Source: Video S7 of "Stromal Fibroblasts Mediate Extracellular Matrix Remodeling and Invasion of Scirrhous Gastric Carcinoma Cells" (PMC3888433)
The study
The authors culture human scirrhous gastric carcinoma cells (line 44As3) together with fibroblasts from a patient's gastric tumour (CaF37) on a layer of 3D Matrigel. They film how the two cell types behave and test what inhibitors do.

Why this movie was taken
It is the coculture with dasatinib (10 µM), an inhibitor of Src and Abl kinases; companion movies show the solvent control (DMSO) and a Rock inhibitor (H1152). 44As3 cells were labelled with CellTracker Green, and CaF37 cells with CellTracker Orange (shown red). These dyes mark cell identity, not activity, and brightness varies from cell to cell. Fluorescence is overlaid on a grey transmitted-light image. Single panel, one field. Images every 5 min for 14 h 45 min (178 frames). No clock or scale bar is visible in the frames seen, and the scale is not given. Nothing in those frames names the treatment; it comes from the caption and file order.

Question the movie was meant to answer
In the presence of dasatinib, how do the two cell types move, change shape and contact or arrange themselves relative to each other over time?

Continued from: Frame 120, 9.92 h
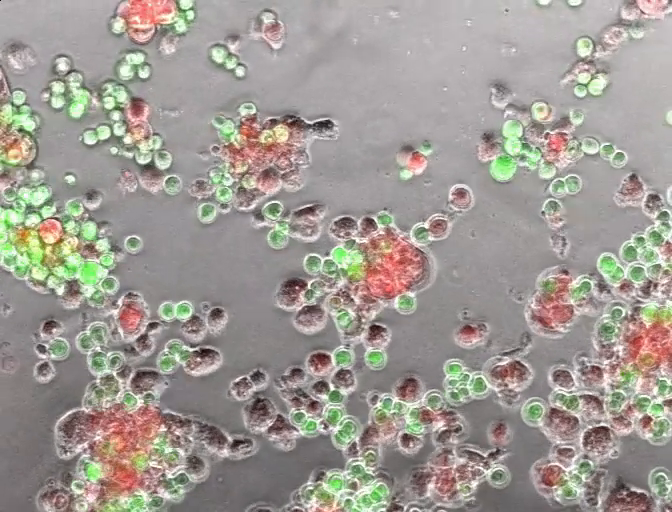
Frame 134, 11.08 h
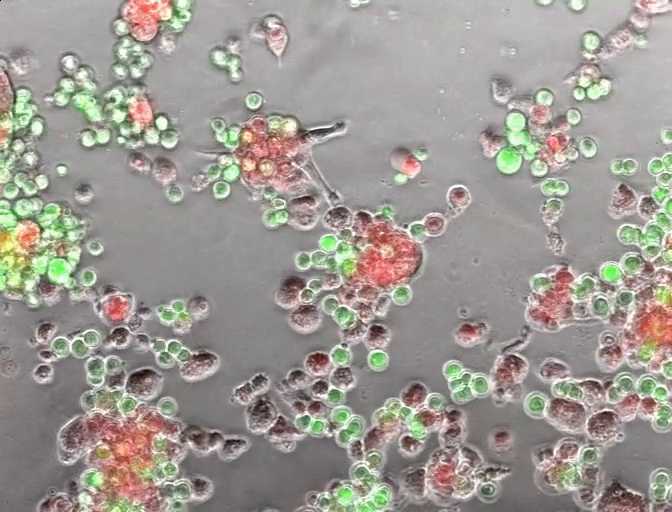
The fibroblasts can now form long, thin processes despite dasatinib, so protrusion is delayed or weakened, not abolished. The cluster left of centre sends out a fine spike on its far side, visible from about 10.3 h, and its blunt process narrows and lengthens. A third process appears by about 10.67 h and by 11.08 h reaches a round cell on the central cluster, the clearest process between clusters so far. Residual actin assembly probably drives these extensions, but no clear traction through the new link is visible yet. Meanwhile the cluster's body becomes rounder, as expected of contraction.

The left-hand group shifts away from its neighbours and compacts, probably pulled by cells out of view, leaving behind the solitary CaF37 cell, which stays rounded. At lower left, the smooth arm I described loses continuity and beads into rounded cells, so that merging did not last. The 44As3 cells remain round; a pair below the left-hand group becomes several smaller bodies against a fibroblast, possibly by division.

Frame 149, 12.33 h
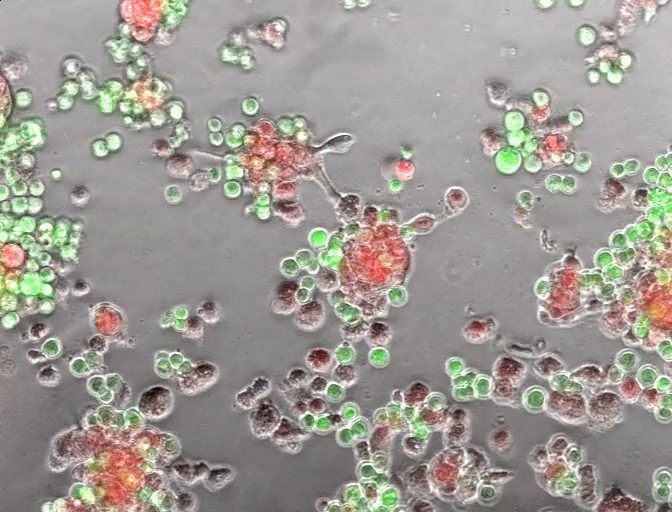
The fibroblasts are now probably transmitting pull through their thin processes, not only through direct contact. The link between the central cluster and its neighbour holds while it shortens, and the two clusters draw modestly closer. The fibroblast at its far end moves toward it, as expected of residual actomyosin contraction across a firm attachment. On the opposite side of the central cluster, the old tether becomes a taut strand to the same outer cell, suggesting it is being stretched as the cluster shifts.

Hold is still selective. The blunt process into the sparse region ends in a rounded knob without advancing. On the right, a process between a lower fibroblast and the cluster above loses its connection by 12.33 h, leaving a detached fragment. The solitary CaF37 cell stays rounded within its clear rim.

At the upper left, a bright CaF37 cell abruptly turns dim and irregular by 11.33 h; overlap, deformation or dye loss through damage are possible. The 44As3 cells remain round, so they are still probably passengers.

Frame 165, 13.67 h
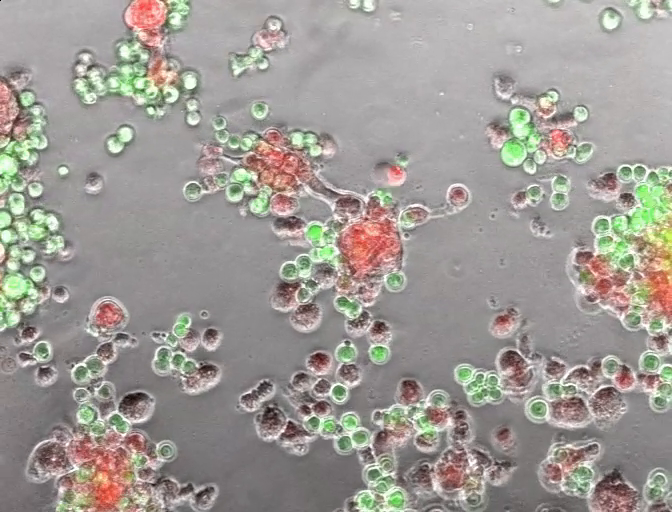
The fibroblasts are now clearly generating traction through their long processes, so slow adhesion and contraction still work under dasatinib. The link between the central cluster and its neighbour shortens and thickens, and the two clusters move distinctly closer. On the neighbour's far side, two granular cells linked by the fine spike are drawn toward it, mainly between 12.75 and 13.25 h. Actomyosin pulling along firmly held processes is the likeliest cause. The knobbed process facing the sparse region, with no visible partner, retracts by about 13.0 h, which suggests that gripping another cell is what stabilises a process here.

On the right, the elongated CaF37 mass moves against the large aggregate and rounds into it by 13.67 h, with 44As3 cells collecting along its upper flank. At the upper left, the dim fibroblast draws out toward the bright CaF37 cell above, gathering 44As3 cells around it.

A few 44As3 cells in a small nearby cluster become angular, from pulling or protrusion; most remain round. The solitary CaF37 cell still stays apart.

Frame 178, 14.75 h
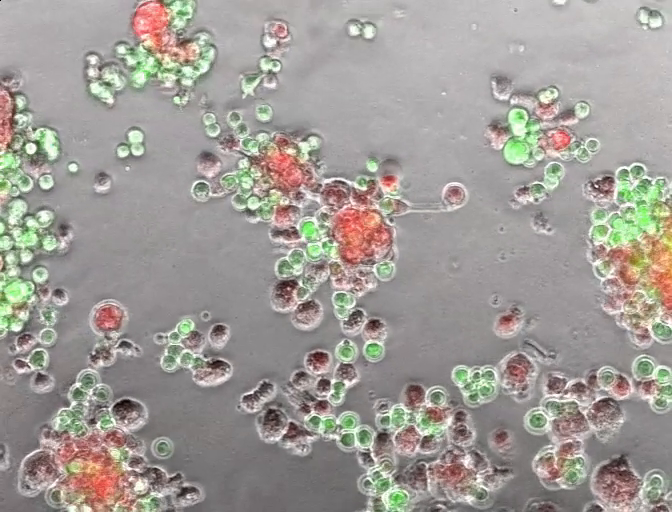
The fibroblasts' traction has now brought the two central clusters into near-direct contact. The linking process shortens until, by 14.75 h, rounded CaF37 cells fill most of the gap, so residual contraction can complete a slow gathering step under dasatinib. Pulling is not equally effective everywhere: on the opposite side, the tether straightens and lengthens as the central cluster moves away, while its outer cell barely follows, probably held by the gel. On the neighbour's far side, one granular cell rounds up and stays outside. At the upper left, the dim fibroblast draws in against the bright CaF37 cell, and the 44As3 cells pack around both.

An isolated 44As3 pair becomes three cells between 14.42 and 14.58 h: one cell visibly cleaves, with no neighbour to supply the third, so carcinoma cells still divide late in treatment. In the small cluster nearby, the angular 44As3 cell sharpens into a star shape with several points by about 14.3 h and keeps it, a clear exception to the rounded carcinoma cells.

The movie ends with compact mixed aggregates, mostly round 44As3 cells and an unbridged sparse region. In the companion DMSO movie, fibroblasts link by long processes within about 2 h and the cells gather into one dense mass by this time. The limited spreading and gathering here therefore fit a drug effect, though only one field per condition is compared.

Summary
The CaF37 fibroblasts drive most of the reorganisation: they contract, join neighbours and carry along round 44As3 carcinoma cells. At 0 h the cells are mostly rounded and dispersed or loosely clumped. During the first 2–3 h, rounded fibroblasts change shape within minutes, dock and compact. By 3.08 h one extends a process, and by 3.67 h it has pulled itself to a carcinoma group, towing a 44As3 cell. Near 5 h a second docks on the central cluster and takes until about 7.4 h to draw in its rear. From 6 to 9 h, clusters merge into mixed aggregates, although some contacts break. Long processes between clusters appear after 10 h. One links two central clusters by 11.08 h and shortens until they nearly touch at 14.75 h.

Each step is short-range, but the cumulative effect is large: open gel expands from roughly one-tenth to nearly half of the field. Adhesion and residual actomyosin tension are the likely mechanism, but neither was measured. Some 44As3 cells divide, most clearly at 8.83–8.92 h and 14.42–14.58 h.

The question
In dasatinib, CaF37 cells move, bleb-like or by pulling, and extend few, mostly late and often transient processes. The 44As3 cells stay mostly round and behave largely as passengers, with no clear invasive migration; one late star-shaped cell is an exception. Together they form compact mixed aggregates separated by open gel rather than a connected network.

The companion movies sharpen this. In DMSO, fibroblasts link by long processes within about 2 h, form taut cords by 3–4 h and gather into one dense mass, leaving nearly nine-tenths of the field open at the end, partly because cells leave the view. With H1152, long thin processes persist as a network and about one-third is open. Dasatinib therefore differs from both: elongation and linking are reduced, while local contraction continues. With one field per condition and unequal starting crowding, this is a strong visual difference, not a statistical one. A review of this work reports that dasatinib blocks fibroblast–carcinoma association and invasive foci (PMC4695876). Here contacts do still form, so stretched links and a single large focus are what is most visibly lost. Engulfment and invasion into the gel cannot be judged from one overlaid view.

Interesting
1. *Partial sorting.* By 14.75 h, bright CaF37 cells often form cores with 44As3 cells around them, especially in the upper-left and central aggregates. Fibroblasts also occupy the centre of the foci described in this coculture (PMC4695876), so sorting may survive dasatinib. Stronger fibroblast cohesion or tension could explain it. I am moderately sure of the pattern, less of the cause, because dim fibroblasts also lie outside. Test with confocal stacks and cadherin or myosin perturbation.

2. *Travel without a visible link.* A small CaF37–44As3 unit in the sparse region moves about three fibroblast diameters from 3.08 h and lies beside the central cluster by 14.75 h. Debris on distant gel drifts only about one diameter in a similar direction, so field drift does not account for it. Local gel deformation could: in the bead movies, beads move roughly twice as far under CaF37 cells alone as under 44As3 cells alone. Unseen processes could contribute. Test with beads in the dasatinib coculture and laser ablation of the cluster.

3. *Partner-stabilised processes.* The cluster-to-cluster link shortens productively, while two partnerless processes are lost, by about 9.0 and 13.0 h. Cell contact may replace weak matrix grip. Confidence is low, from few examples. Test by cutting links, imaging adhesions and comparing process lifetimes with DMSO.

